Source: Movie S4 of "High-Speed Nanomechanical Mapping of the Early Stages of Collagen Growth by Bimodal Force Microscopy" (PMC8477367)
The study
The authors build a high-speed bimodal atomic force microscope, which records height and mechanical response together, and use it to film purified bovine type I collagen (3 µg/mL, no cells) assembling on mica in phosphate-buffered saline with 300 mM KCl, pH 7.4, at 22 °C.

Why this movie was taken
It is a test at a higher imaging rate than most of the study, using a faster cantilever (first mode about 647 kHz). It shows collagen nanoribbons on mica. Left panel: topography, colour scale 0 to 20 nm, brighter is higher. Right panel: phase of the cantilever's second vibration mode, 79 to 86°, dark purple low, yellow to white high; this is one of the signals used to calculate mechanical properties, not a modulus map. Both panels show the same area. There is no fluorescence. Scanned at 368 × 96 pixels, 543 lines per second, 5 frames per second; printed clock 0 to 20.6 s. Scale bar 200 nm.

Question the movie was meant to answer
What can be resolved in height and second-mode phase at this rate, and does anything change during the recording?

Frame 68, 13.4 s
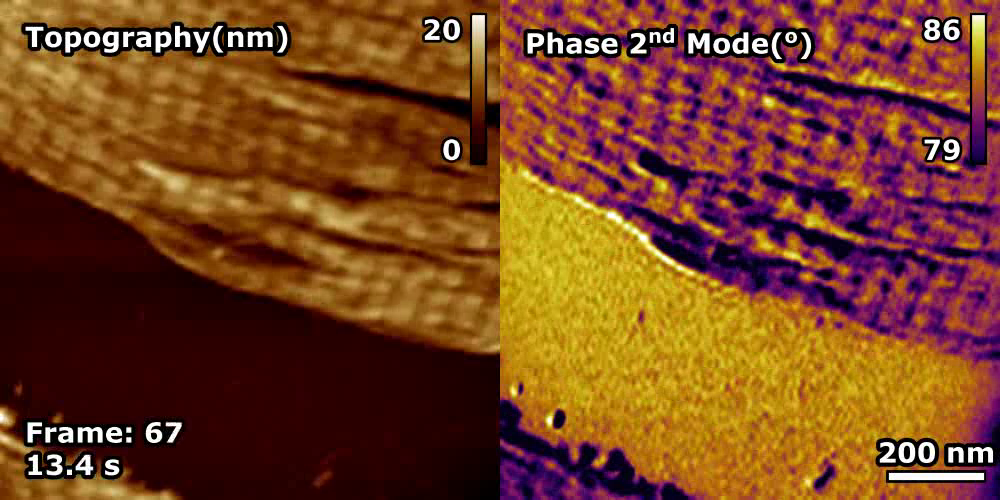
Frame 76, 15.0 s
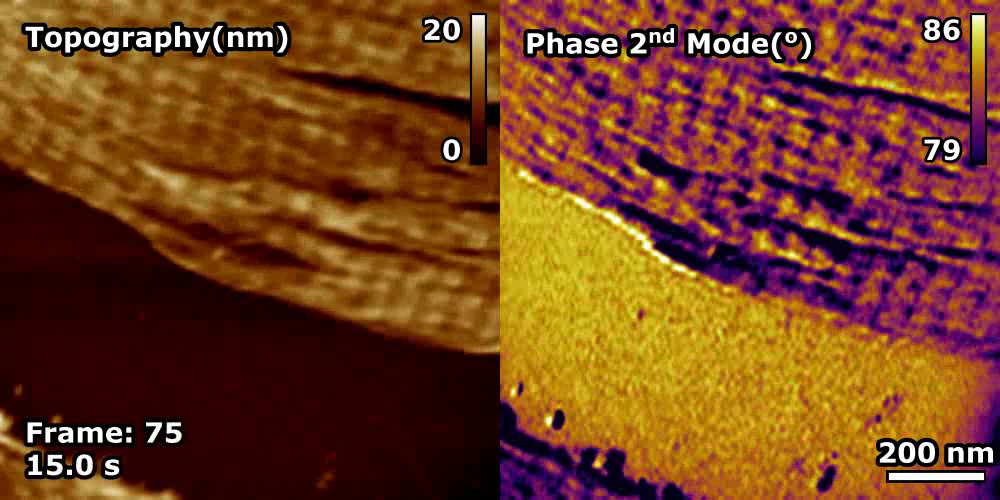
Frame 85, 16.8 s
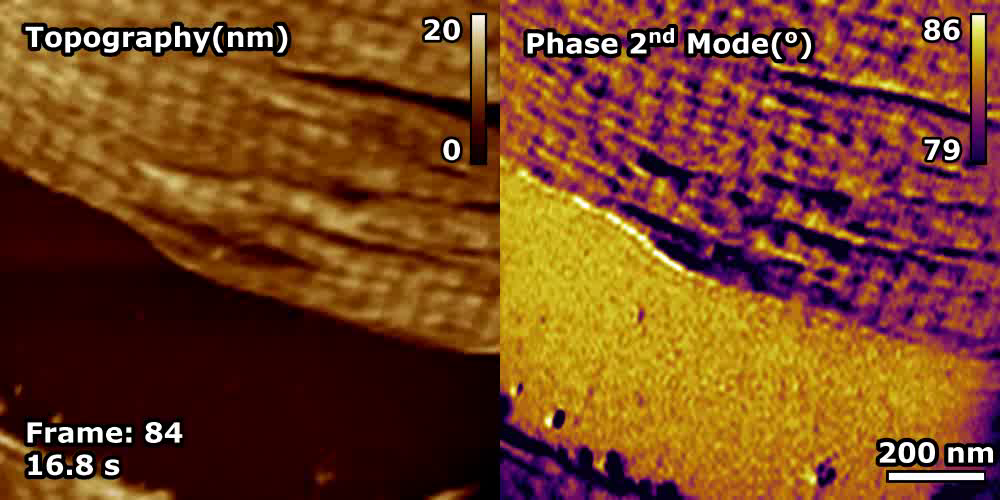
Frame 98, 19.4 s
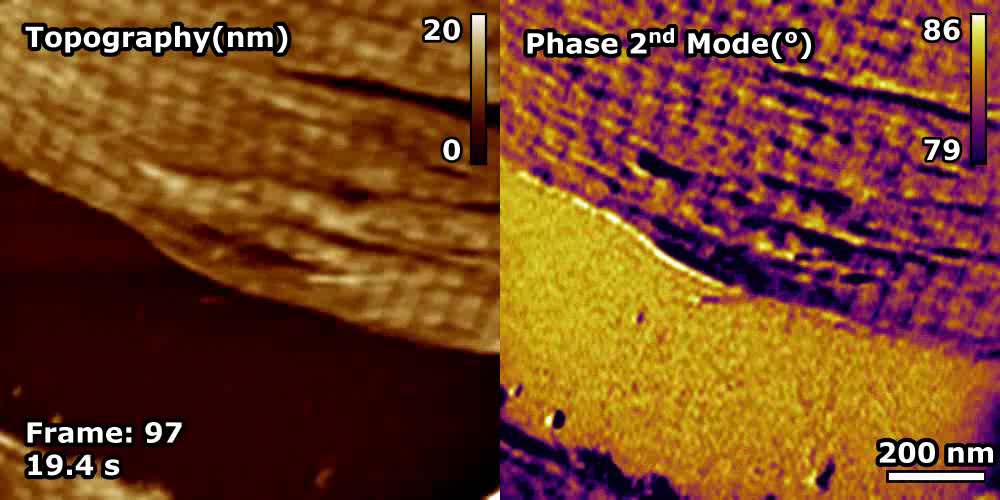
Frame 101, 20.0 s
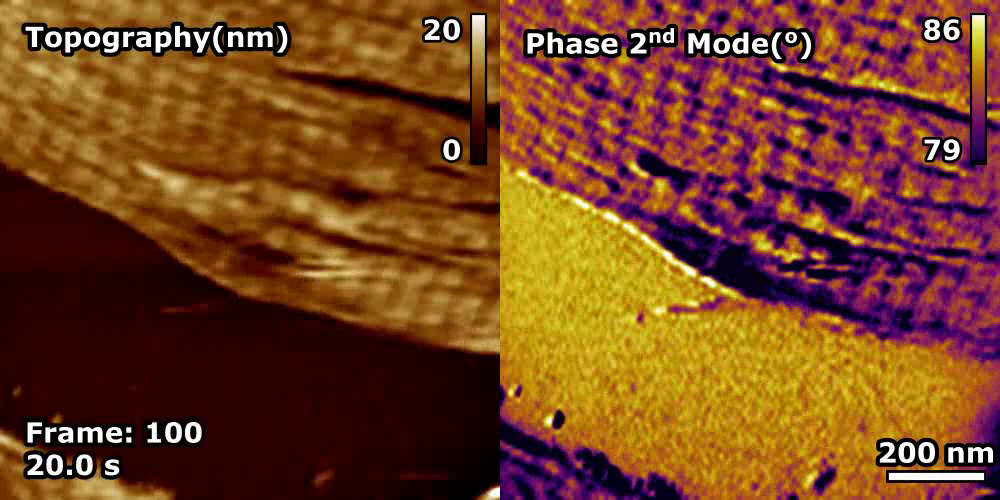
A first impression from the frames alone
Marginal strand loosens in steps: bow, pause of about 6 s, then rapid advance along the edge. The frames show the strand bow at 12.2-12.8 s, hold and partly ease until about 18.6 s, then low phase spreads several tens of nm by 19.4 s and over 100 nm more by 19.8-20.0 s, with tall streaks about 200 nm farther on in the last scan. A long arrest followed by fast advance resembles stick-slip peeling along a row of weak lateral contacts. If arrests fall on D-band rows, the banding would set the unit of unzipping. That link is inference. The tip may supply the force, and phase alone could report a changed tip contact.

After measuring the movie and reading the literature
Collagen sheet edge loosens abruptly under fast scanning
In one film of a thin collagen sheet, a piece of the edge jumped outwards by about 16 nm, stayed put for nearly 7 seconds, then straightened while about 250 nm of edge changed within two or three scans; the scanning tip may have tugged it loose, but that was not tested.

The cause is untested: the film has no change of force, line rate or scanning pause. What is seen is one event, at one margin, in one of four movies.

Beside the lower cleft, the collagen edge lies within about 1 nm of its position in frames 45-58, jumps outwards by about 16 nm at frame 63 (12.4 s), holds at 14-21 nm to frame 98 (19.4 s), then inverts to -9.5 nm by frame 104. As it straightens, the edge farther along bulges by 10-15 nm. Height changes as well as phase, while phase on mica and the distant sheet stays steady, so this is not a phase-only effect or a general tip change.

Two corrections apply. The frames behave as a three-scan running average, so one streak fills three frames. After approximate de-averaging, the late advance is not a smooth front: a patch roughly 30-60 nm long appears in scans 97-98, then scan 99 gains about 250 nm of low-phase edge and a separate patch over 100 nm farther on. Nor was the margin quiet beforehand. The bow edge moved 8 nm inwards at frames 6-8 and crept back, and the neighbouring edge's later retreat only returns it to its earlier position.

The best reading, at about 65%, is disturbance of a weakly held strand by the tip. Near-margin streaks coincide with 3 of 3 shifts of the bow edge. But only 2 of the 10 streak scans up to frame 94 have such a shift, the frame-63 streak is weak, and I made the comparison after the fact. Streaks are thus not sufficient, and may be consequences. Spontaneous or growth-driven rearrangement remains a serious rival, at about 22%.

Outside evidence makes the tip plausible. The authors name tip force as a factor that might alter growth dynamics, a large tapping force disturbed collagen microribbon alignment on mica (PMC4931465), and fast scanning can disrupt strong protein binding.

Stick-slip paced by the D-band is not established. Two steps cannot test it, and the contrast is banded at 63-64 nm, so a thresholded boundary tends to end on a band. The banded marginal strip did not slide measurably before frame 102.

The source paper uses Movie S4 as a speed demonstration, and its still, Fig. S5, shows an edge that looks intact. Movies S1-S3 show growth and merging in sampled frames, but are too slow to exclude such events. This is a new case of a known kind: one well-timed example, with the mechanism open.

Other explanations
1. Stick-slip unzipping with arrests set by D-band rows: 5%. Test needed: many arrest positions against the banding. Cannot be run: 2 main steps, and phase contrast is banded at 63-64 nm, so a thresholded front tends to end at a band edge. Against a steady front: raw 99 gains a main patch and a separate patch over 100 nm farther on. Generic stick-slip without D-band is not excluded.
2. Spontaneous or growth-driven rearrangement of slack: about 22%. For: creep and smaller edge steps from the start of the film, the neighbouring edge returning to an earlier position, and 8 of 10 early streaks without a bow shift.
3. Phase-only or global tip change: <5%. Edge moves 10-25 nm in height; distant phase steady. A local contact effect may still enlarge the low-phase area.
4. Loose collagen caught at the tip making the late streaks: about 5% alone; may coexist.
5. Averaging artefact: smears steps over 3 frames, cannot make a 6.8 s hold.

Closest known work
Nearest: PMC4931465 (passages opened; figure not viewed). HS-AFM of type I collagen microribbons on mica; a large tapping force intentionally disturbed the alignment (Fig. 3a, 10 s/frame). Same: a tip can disorder D-banded microribbons on mica. Left as new: one sub-second recording of shift, hold and further failure at a margin, with second-mode phase, at a stated 1 nN, without deliberate disturbance.
PMC7496922 (passages opened): fast scanning disrupts streptavidin-biotin binding; line rate matters more than set point; lateral force discussed. Different system.
PMC8477367 (source, passages opened): merging and D-band alignment of microribbons, roughly the reverse.
PMC6198748 (abstract opening only): single-fibril tensile failure by AFM, different loading.
Eight searches gave no paper on stepwise edge loosening of collagen microribbons; they cover titles and abstracts in open PMC only.

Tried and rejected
Global drift or tip change: rejected. Treating frames as independent scans: rejected. Steady along-edge front: not fitted. Sliding of the banded marginal strip before failure: none above about 1 nm to frame 102. Arrests versus D-band rows: too few and confounded. Row order within a scan: inconclusive, slow-scan direction unknown. Streaks as sufficient cause: not supported, 8 of 10 early streak scans have no bow shift. Adjacent-edge retreat as progressive damage: dropped, it is a return to an earlier position. Edge-step detector: recovers the bow and step 2 but has false jumps on streaks, so steps of 10 nm or less are not distinctive.

